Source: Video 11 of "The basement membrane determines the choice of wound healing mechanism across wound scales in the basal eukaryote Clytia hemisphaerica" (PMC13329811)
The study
The authors wound the single layer of large, flat epithelial cells (about 50 µm across) on top of the bell of live, transparent medusae, film the wounds, and use drugs to test what different actin-based processes contribute in wounds of different sizes.

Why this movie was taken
It is part of the inhibitor tests on small wounds between cells, defined as gaps 1-3 cell widths across. Such wounds are made by scratching or gently pressing the bell; the sheet rips and exposes the basement membrane in the gaps. The animal was incubated for 20 min in cytochalasin B (1 µM in the Methods), an inhibitor of actin polymerization, before wounding. Single-panel DIC (transmitted light), with no fluorescent marker. Frames are 11 s apart, 288 frames (about 53 min if none were dropped), played at 7 frames per second. No clock or scale bar is visible in the frames supplied; the time from wounding to the first frame is not given.

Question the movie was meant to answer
With actin polymerization inhibited, how do the cell edges around small wounds behave, and what happens to the size and shape of the gaps over time?

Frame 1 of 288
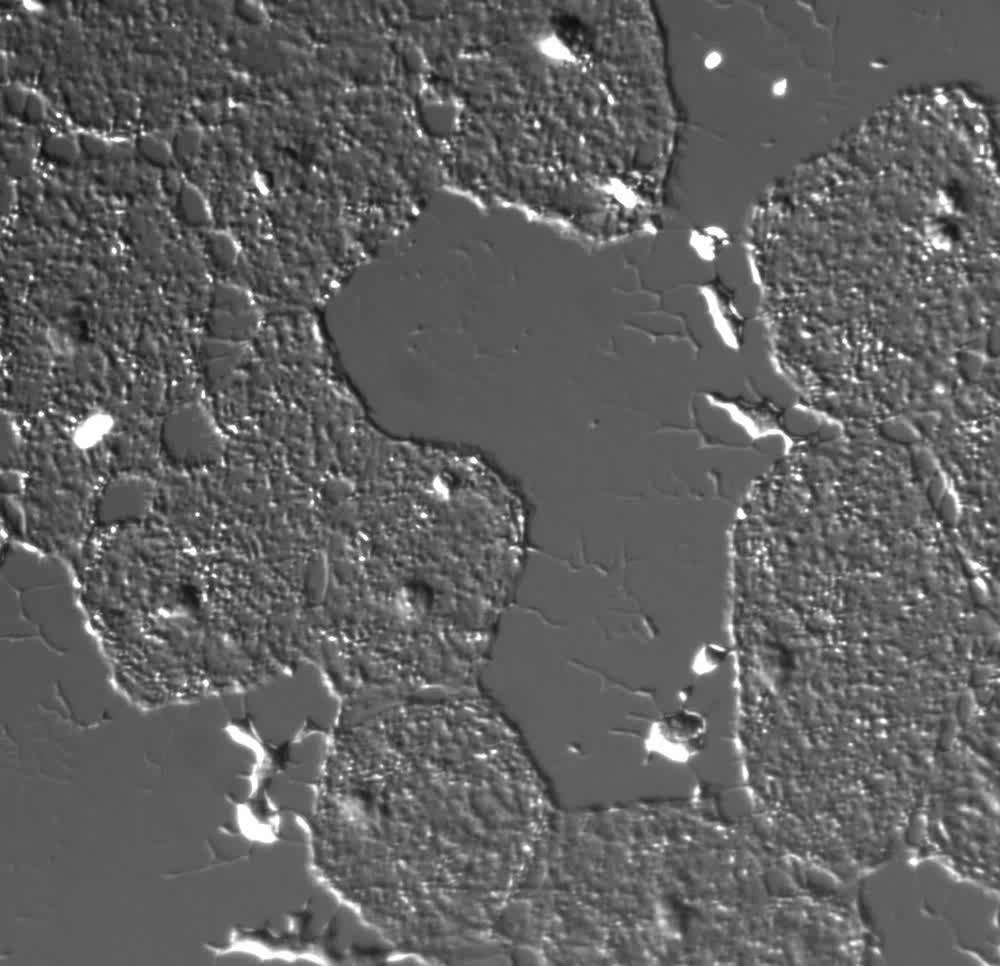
The system is the epithelium covering the jellyfish bell, a single layer of very flat cells that lies on a transparent basement membrane and seals the animal from seawater. Here the sheet has ripped. The granular areas are cells, some with a shallow pit or mound that is probably the nucleus, and the smooth areas are bare matrix. The central gap is roughly one to three cells across, but a narrow, debris-strewn neck joins it to another bare area at its upper right, and other gaps lie around it. Small smooth pockets line up between neighbouring cells; they are probably microwounds, tiny holes where junctions have pulled apart. Fine branching lines on the matrix may be retraction fibres, membrane remnants or creases, and the refractile clumps are likely damaged-cell debris.

In earlier work on Clytia, cells bordering gaps spread lamellipodia over the matrix until opposing edges met, and a myosin-dependent actin cable then contracted; a purse string took over where the basement membrane was torn, and wound size did not predict the choice (PMC5735930). Cytochalasin B caps growing filament ends, so it should block protrusion first; existing filaments and myosin could still generate tension. The test is whether the edges can advance, hold or retract without new polymerization.

At this moment the gaps are open and their margins sharp, some scalloped around individual cells, with no obvious broad, thin lamellipodia. One frame cannot show whether these edges are moving, or attribute their form to the drug.

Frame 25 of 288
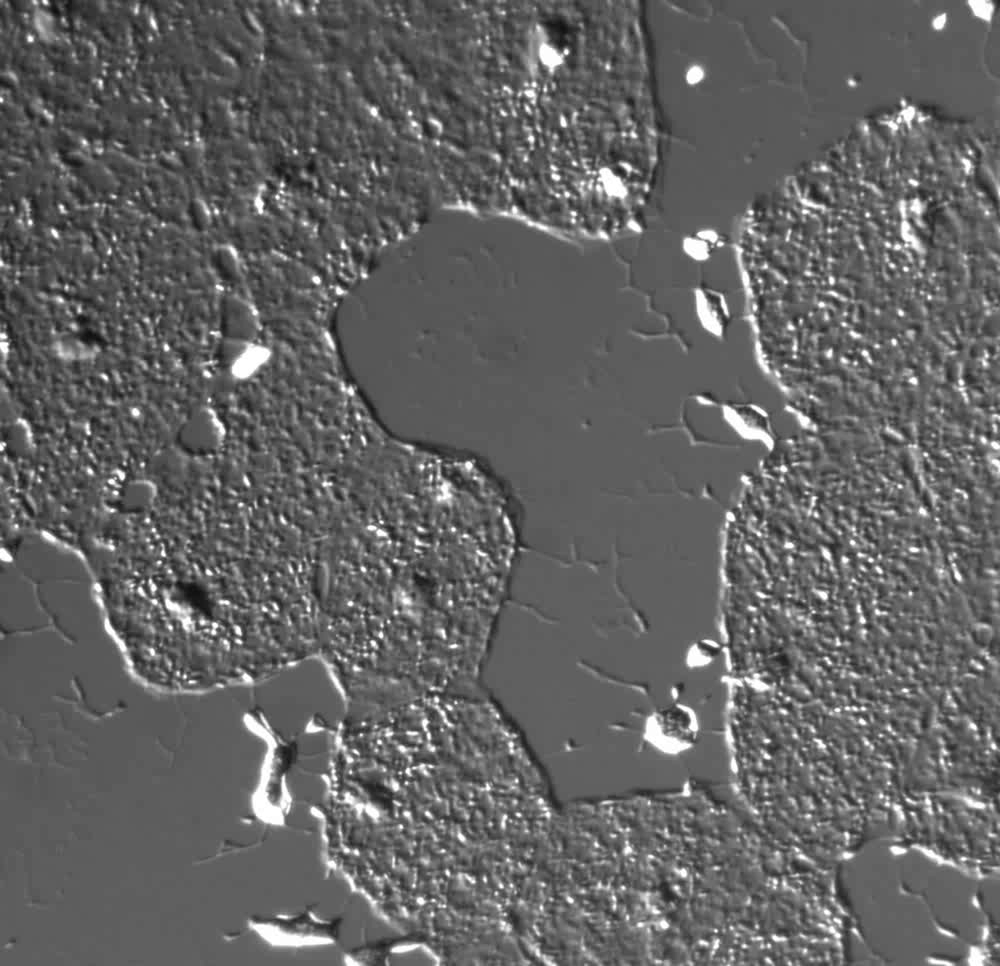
The narrowest openings are closing within about four and a half minutes, so cytochalasin B at this dose has not stopped neighbouring cells from sealing tiny holes. Most pockets in the upper-left sheet and along the cell border to the right of the central gap have vanished, and the remaining ones are smaller and rounder. This supports reading them as microwounds between cells. In the same study, microwounds under this drug closed without lamellipodia, which the authors attribute to contraction of an actin ring. Contraction around each pocket is therefore the leading explanation, though DIC does not show the ring, and compression of the sheet may help.

The central gap remains open. Its upper margin has lost its scallops and become a smoother arc, which fits tension along the edge, probably from existing actomyosin, although pockets at the rim closing would also smooth it. No broad lamellipodia are visible. The gap shortens by only about 2%, and marks on the bare matrix draw together by a similar amount lengthwise and rather more across, so the underlying bell deforming can account for this shortening without cells crawling forward.

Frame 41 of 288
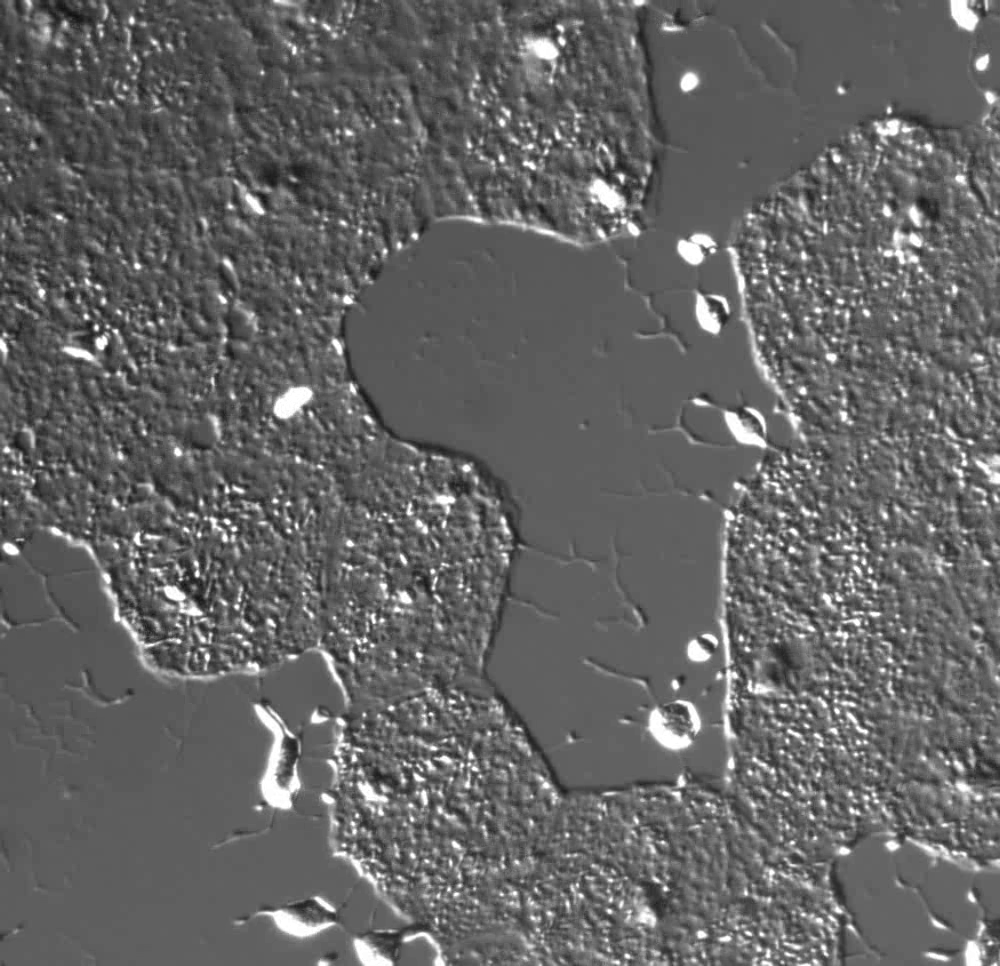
The cells keep sealing tiny openings over these three minutes while the large gap stays open. Along the border left of the central gap, the pockets shrink progressively: the largest loses more than 60% of its area, and the lower ones dwindle to a remnant or vanish. Steady shrinkage from all sides fits contraction around each hole, the explanation the authors give for cytochalasin B microwounds; cells relaxing together or small residual protrusions could contribute, and DIC cannot separate them.

Around the central gap, the cells' upper, left and lower margins move in slightly, yet the gap keeps its shape and its edges stay sharp, without broad lamellipodia. The gap shortens by about 3%, and matrix marks draw together by almost as much, so bell deformation explains most of the shortening. The left margin moves somewhat further than nearby marks, hinting at slow real advance, perhaps by tension or recoil.

In the cell between the central and lower-left gaps, the nuclear pit becomes obscured and rod-like granules radiate around it. This local change probably reflects rearranging cytoplasm, possibly as cortical actin weakens, though a slight focus shift could sharpen it.

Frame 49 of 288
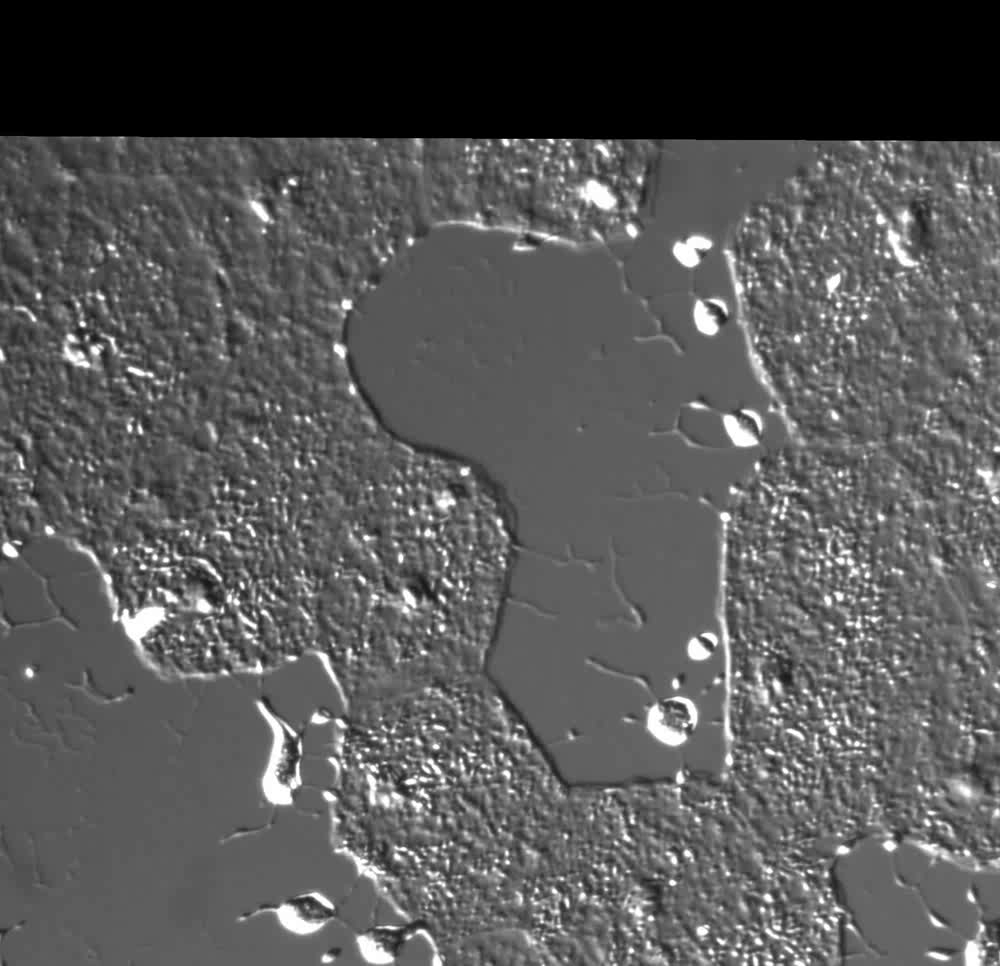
The cells still do not close the central gap over these 90 seconds. Its outline is nearly unchanged and its edges stay sharp, with no broad lamellipodia. The lower margin creeps inward slightly more than the nearby matrix marks, which fits slow pulling or relaxation at least as well as residual protrusion. In the sheet to the left, the remaining pockets between cells shrink or disappear, so neighbours can still seal where they are almost touching.

Granules beside the nucleus of the cell upper right of the gap regroup into an elongated cluster, and the radiating rods between the central and lower-left gaps give way to a curved outline. The cytoplasm therefore still rearranges, making a fixed, drug-induced pattern there less likely, although focus may contribute.

Bright specks crossing several cells are not cargo: they move in parallel as the stabilised image is shifted, so they probably lie outside the tissue while the animal drifts.

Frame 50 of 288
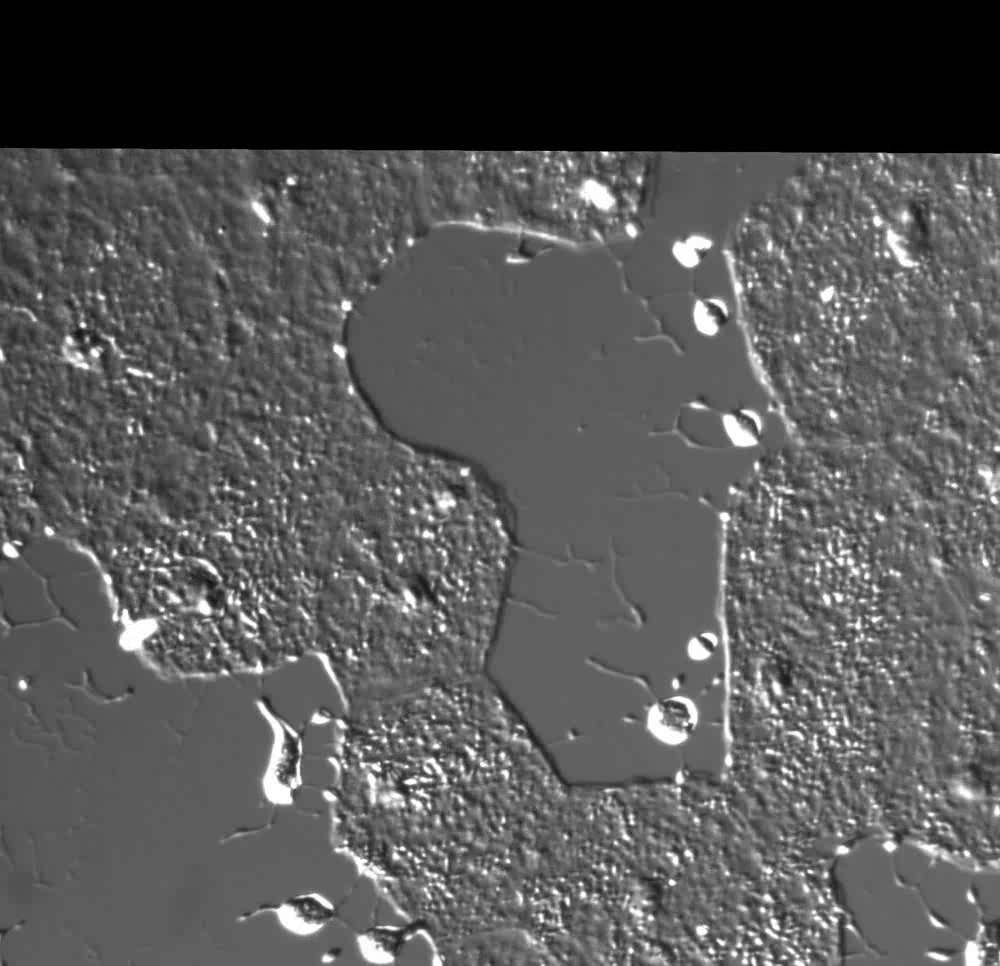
The cells make no measurable progress in these 11 seconds: the central gap keeps its outline, and its bordering cells stay in register with the creases and remnants on the exposed matrix. Any residual advance is therefore too slow to register over a single frame, consistent with the gradual creep seen earlier, but a pause this short cannot show that cytochalasin B has stopped the edges.

The small flap at the upper margin, which seems to push into the gap, is not a lamellipodium. It drifts along with the specks crossing the cells as the field is shifted to follow the animal, so it probably lies on the optics or chamber rather than in the epithelium. The bright rod now at the rim of the lower-left gap is drifting too: it has crossed several cells since the movie began, unlike the stretched fragment nearby, which stays in register with the matrix.

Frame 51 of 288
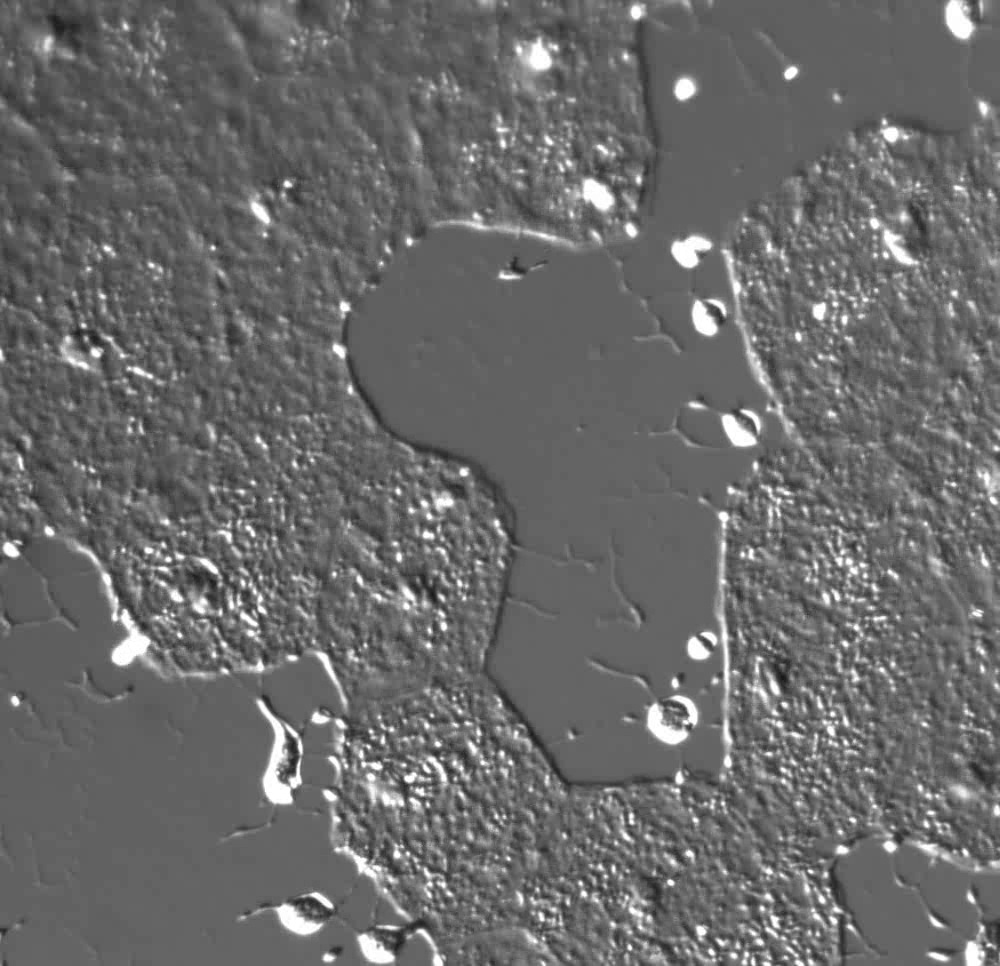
The bordering cells again hold their positions over these 11 seconds: the central gap's outline, its rim beads and the marks on the bare matrix all stay in register, with no protrusion visible. As before, one interval cannot separate a stopped edge from slow creep.

With the field repositioned, the sheet above comes back into view, and with it the narrow neck that joins the central gap to the broad bare area at the upper right. Edges there are also sharp, with no obvious broad lamellipodia, and the neck remains open. The cells at the neck therefore still border a larger connected opening, which matters when judging whether this wound can close as a small gap.

The flap has now come away from the upper margin, confirming that it is not part of a cell. It and the other drifting specks move only slightly relative to the tissue while the field jumps much further, so they probably sit on the chamber, with the animal sliding past, rather than on the optics as I had allowed.

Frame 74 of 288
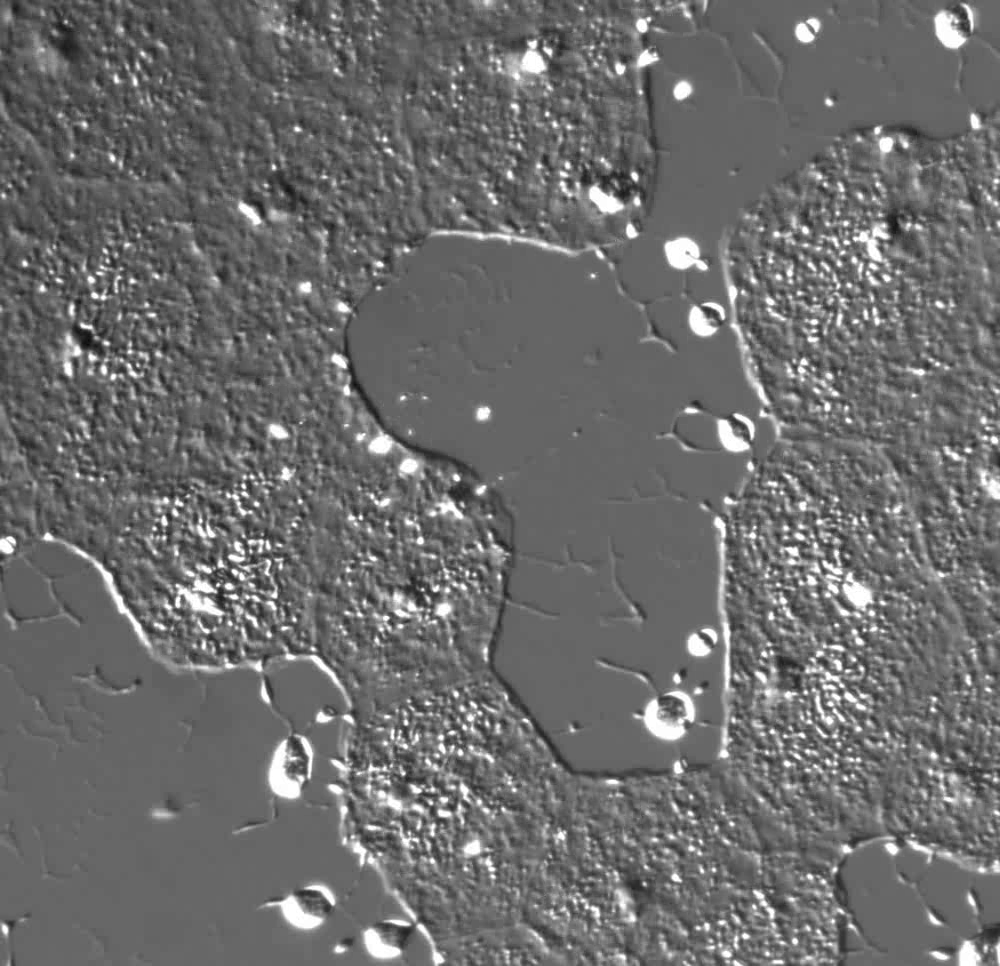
The bordering cells barely gain ground of their own while the whole wound bed shortens beneath them. Over about four minutes the central gap loses roughly 3% of its length, and marks on the matrix draw together by the same 3% or slightly more. Bell shape change can therefore account for nearly all of the narrowing, leaving at most a small real advance of the lower margin beyond the mark next to it. The lower-right corner moves most and rounds slightly, but no broad lamellipodium appears. The rounding fits residual edge tension or relaxation, though DIC cannot exclude slight remaining protrusion under cytochalasin B.

In the lower-left gap, a stretched cell fragment loses its thick tail and rounds up, leaving a thin strand toward the sheet's rim. It probably detached and recoiled; the sheet edge beside it moves little relative to the matrix.

Rod-like granules again hide the nuclear pit between the two gaps, and granule clusters sharpen in several other cells. Cytoplasm may be rearranging, but matrix lines sharpen too, so focus contributes. Bright specks sweep across the gap and reach its left rim; these are drifting debris, not retracting cell edges.

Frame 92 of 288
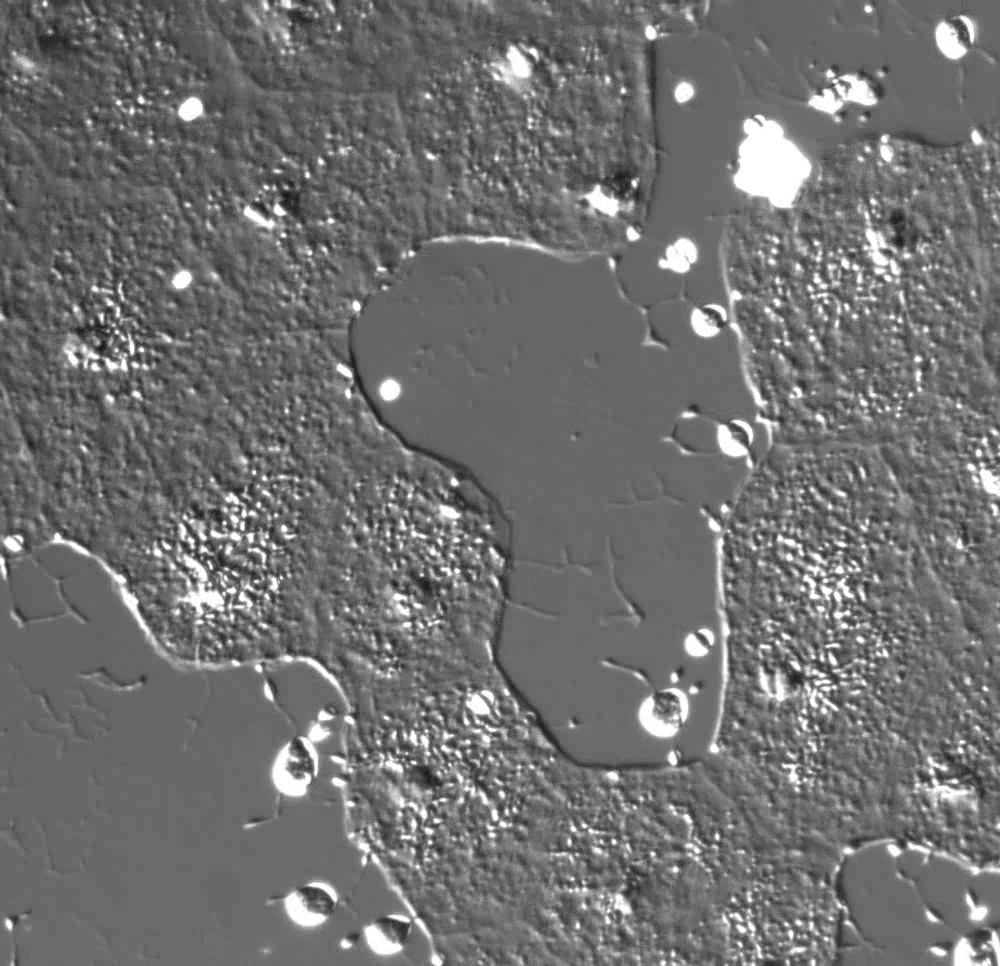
The bordering cells keep nearly the same hold on the matrix over these three minutes or so. The central gap loses about 2% of its length, and remnants fixed on the matrix draw together by about as much. Bell shape change therefore again accounts for almost all of the narrowing; any real advance is close to the limit of what can be measured.

The lower margin and lower-right corner move most, and the corner continues to round, while the upper margin moves in step with the matrix beside it. The edges stay sharp, with no visible lamellipodia. Tension from existing actomyosin would pull a corner smooth like this, but DIC cannot show the cable or exclude slight residual protrusion. The neck to the upper-right opening remains open.

Nuclear pits and granules become clear and obscured at different times in different cells, so a uniform focus shift is not enough to explain it; local cytoplasmic movement or tilting of the bell could. The large bright clump at the neck has drifted in rapidly and is not an arriving cell.

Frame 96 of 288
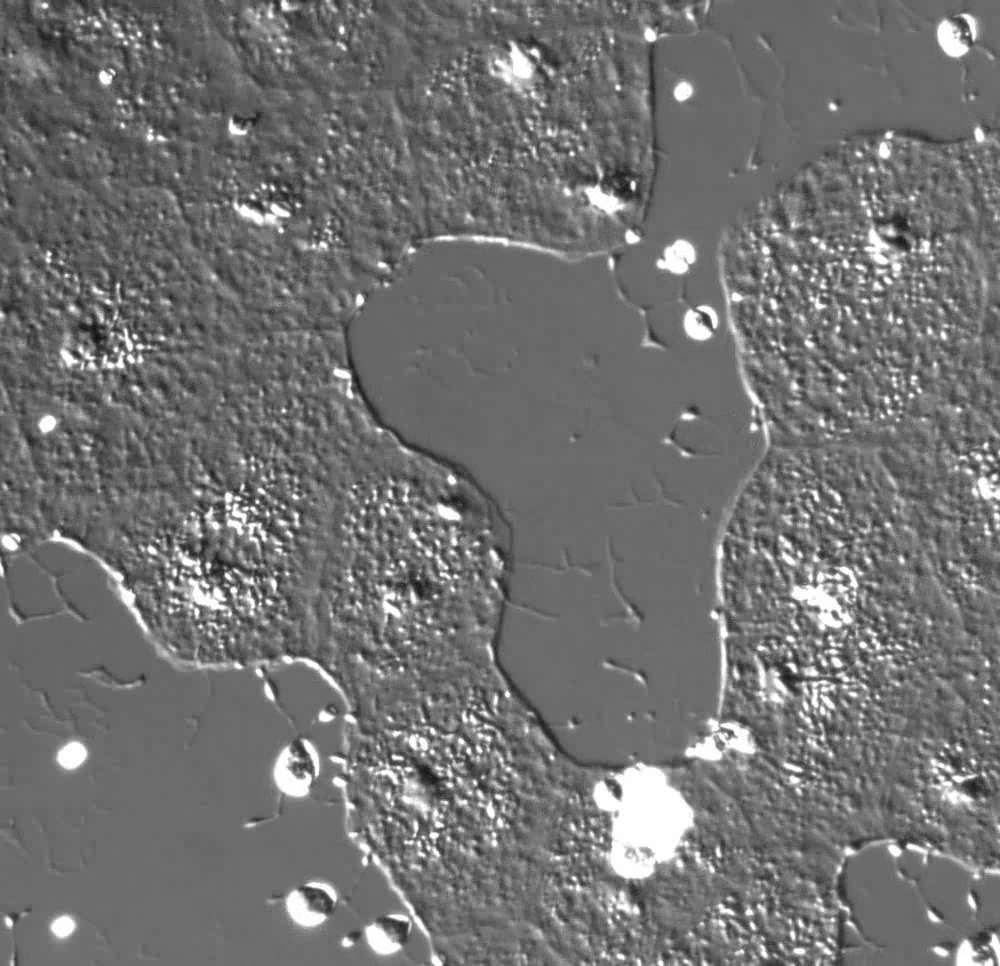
The bordering cells keep their grip on the matrix while loose remains are stripped away from beside them. The large bright clump passes down the right side of the central gap in about 44 seconds. Rounded bodies in its path disappear as it reaches them, including the largest one near the lower end, and it leaves with round bodies attached. It must therefore touch, or nearly touch, the bell. The removed bodies were probably dead or dying cell remnants, held weakly.

The fine lines and a small loop stay on the matrix after the bodies are gone, which favours anchored membrane remnants, retraction fibres or creases. The right margin also loses several beads, and its small bulge now looks like a simple smooth corner. That is more likely clearing of debris than healing, since the gap hardly changes size and no lamellipodium appears. With actin polymerization inhibited, the edge still withstands this disturbance, so attachment persists even though advance is minimal. The new bright patches over the right-hand cell and lower-right corner are drifting debris, not granule clusters.

